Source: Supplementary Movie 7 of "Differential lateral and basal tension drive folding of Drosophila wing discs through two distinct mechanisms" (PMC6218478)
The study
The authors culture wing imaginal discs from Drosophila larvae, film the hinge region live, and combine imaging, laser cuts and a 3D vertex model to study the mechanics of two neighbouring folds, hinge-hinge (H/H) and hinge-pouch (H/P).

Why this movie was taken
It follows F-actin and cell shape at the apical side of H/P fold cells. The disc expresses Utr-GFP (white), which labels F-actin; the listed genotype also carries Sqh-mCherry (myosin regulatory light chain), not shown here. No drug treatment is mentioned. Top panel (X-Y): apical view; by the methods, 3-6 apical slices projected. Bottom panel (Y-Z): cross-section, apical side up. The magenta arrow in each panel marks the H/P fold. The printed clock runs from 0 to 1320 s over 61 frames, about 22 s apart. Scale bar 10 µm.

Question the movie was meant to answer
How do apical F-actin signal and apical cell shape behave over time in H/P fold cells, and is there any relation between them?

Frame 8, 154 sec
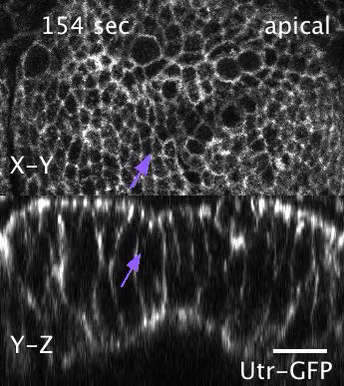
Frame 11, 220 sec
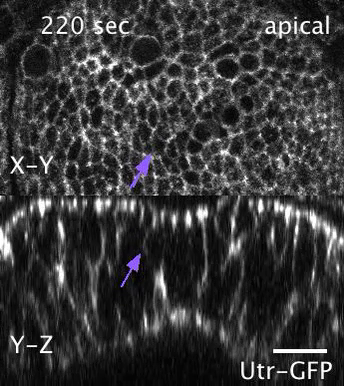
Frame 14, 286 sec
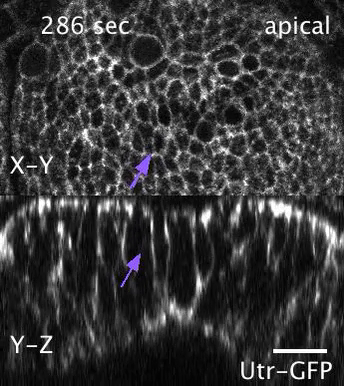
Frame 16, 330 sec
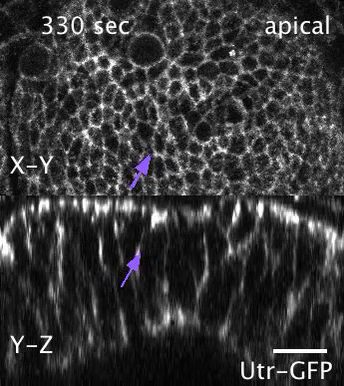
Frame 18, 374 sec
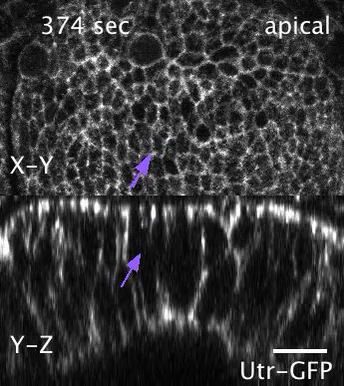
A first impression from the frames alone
Deep shortening events may recur about every 4-6 min, slower than the roughly 1 min apical pulses. Seen: deep apical notches with a lateral membrane traceable far toward the base appear near 154 s, 484-506 s, 836-902 s and 1122-1144 s, and each recovers. Apical F-actin at the dip rises and falls much faster. Inference: two clocks may coexist, a fast apical one and a slow whole-cell-height one that needs time to recharge lateral actomyosin. There are only four events, smaller sunken patches at 594 and 704 s blur the count, and the intervals are unequal, so true periodicity is unproven.

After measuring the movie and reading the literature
Fold cells shorten repeatedly; steady rhythm unproven
Cells in one fold of the fly wing disc shorten and recover every few minutes, as the source paper already plots, but three recordings do not agree on a regular rhythm and show no separate faster rhythm at the cells' top.

What could not be tested comes first: no cell was followed individually, and myosin is not shown, so a whole-cell clock that 'recharges' is untested as a mechanism.

The dips exist. The traced apical surface swings between roughly 0 and 3.8 um below its shoulders, and the section drifts less than one pixel. Three of the reader's four dates match clear excursions. 154 s is weak, 286 s was missed, and 704 s begins one excursion lasting to about 902 s. The reader's dates look fairly regular (p=0.067); replacing 154 s by 286 s gives p=0.19, while a five-event list gives p=0.04. So four events cannot decide.

Movie 6b is longer, 79 min. Its 14 lateral actin peaks come on average every 324 s, near the proposed range, but intervals run from 119 to 935 s and the 220-400 s band is not above noise (p=0.26; p=0.66-0.85 with other nulls). This test would catch a fairly regular rhythm (70-100% power at up to 30% jitter) but often miss a sloppy one.

The evidence is not all one way. Pooling three H/P recordings, slow fluctuations exceed correlated noise for apical (p=0.007) and lateral actin (p=0.048), not depth (p=0.16). With other nulls the values run from 0.004 to 0.069. Three of five fold windows against two of 19 others pass in the apical signal. Movies 7 and 6c carry this; the longest recording does not, and one control region passes too. A loose shared cycle is therefore possible, not shown.

Two separate clocks are not supported. Apical patches lose memory no faster than lateral ones in three of three recordings, significantly slower in two. Against that, the Movie 7 section has more short apical intervals than lateral (34% vs 6%), not seen in 6b or 6c. Whatever slow excess exists is strongest in the apical signal, which the two-clock idea does not predict.

The single H/H recording fluctuates less than half as much, as the authors say.

The sound part is already published: pulsatile height contractions over minutes in H/P cells, an hour-long trace of irregular spikes (Fig. 6d), and apical constriction only loosely tied to height (Supplementary Fig. 7). Interval statistics are not given in what I read. The nearest true oscillator opened is follicle-cell basal myosin, about 7 min. Longer, segmented recordings would settle the sloppy cycle.

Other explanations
1. One sloppy shared cycle of about 4-6 min in apical and lateral F-actin and height (about 22%). For: the pooled excess in 2 of 3 H/P recordings and none in the one H/H recording. Against: absent in the longest recording; significance depends on the null. A cycle with interval CV near 0.5 would usually be missed.

2. Two clocks, fast apical and slow height (about 4%). For: 34% vs 6% short apical intervals in the Movie 7 section; side peaks near 50 s in Supplementary Fig. 7j (n=5 cells). Against: apical half-time not shorter in 0 of 3 exceptions, i.e. equal or longer in all 3 recordings; no short apical intervals in 6b or 6c; the slow-band excess is strongest in the apical signal itself.

3. Different cells entering a fixed section (about 9% as the main cause, likely a contributor). For: fold membranes change faster than flank ones (correlation 0.77 vs 0.91 after one frame); section position unknown. Against rigid drift as the cause: below 1 px.

4. Mitotic rounding (below 3%). It biases the right flank early, but the 286, 880 and 1122 s events remain with a left-shoulder reference.

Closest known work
PMC6218478 (source, opened): same tissue, same minute-scale pulses of lateral F-actin and height, same loose link of apical area to height. Left as new: only a weak, null-dependent excess at 220-400 s in H/P signals, not an established finding.
PMC5865161 (opened): basal myosin oscillation in Drosophila follicle cells, model period about 7 min; similar scale, different surface and tissue.
PMC7043108 (search abstract only): review of pulsed actomyosin contractions.
Five searches found no paper on two rhythms in this fold; the index covers open PMC titles and abstracts only.

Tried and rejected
Row-matching the section to the top view failed (best mean correlation 0.19), so cells could not be linked between panels. My section-wide lateral-versus-height cross-correlation reproduced the paper's link only weakly (Movie 7 height r=-0.25; Movie 6c depth r=+0.30; 6b 0.07 at lag 0 and 0.20 at one frame), so it neither confirms nor disputes the 22 s delay. The first spectral test allowed two-frame periods and gave non-significant 46-48 s peaks. The first notch measure was replaced by path tracing. Interval CVs from 1-3 peaks were ignored. My first report said a faster apical clock 'fails directly' and dismissed the band excess by multiple testing; checks make both statements too strong, and they are withdrawn.

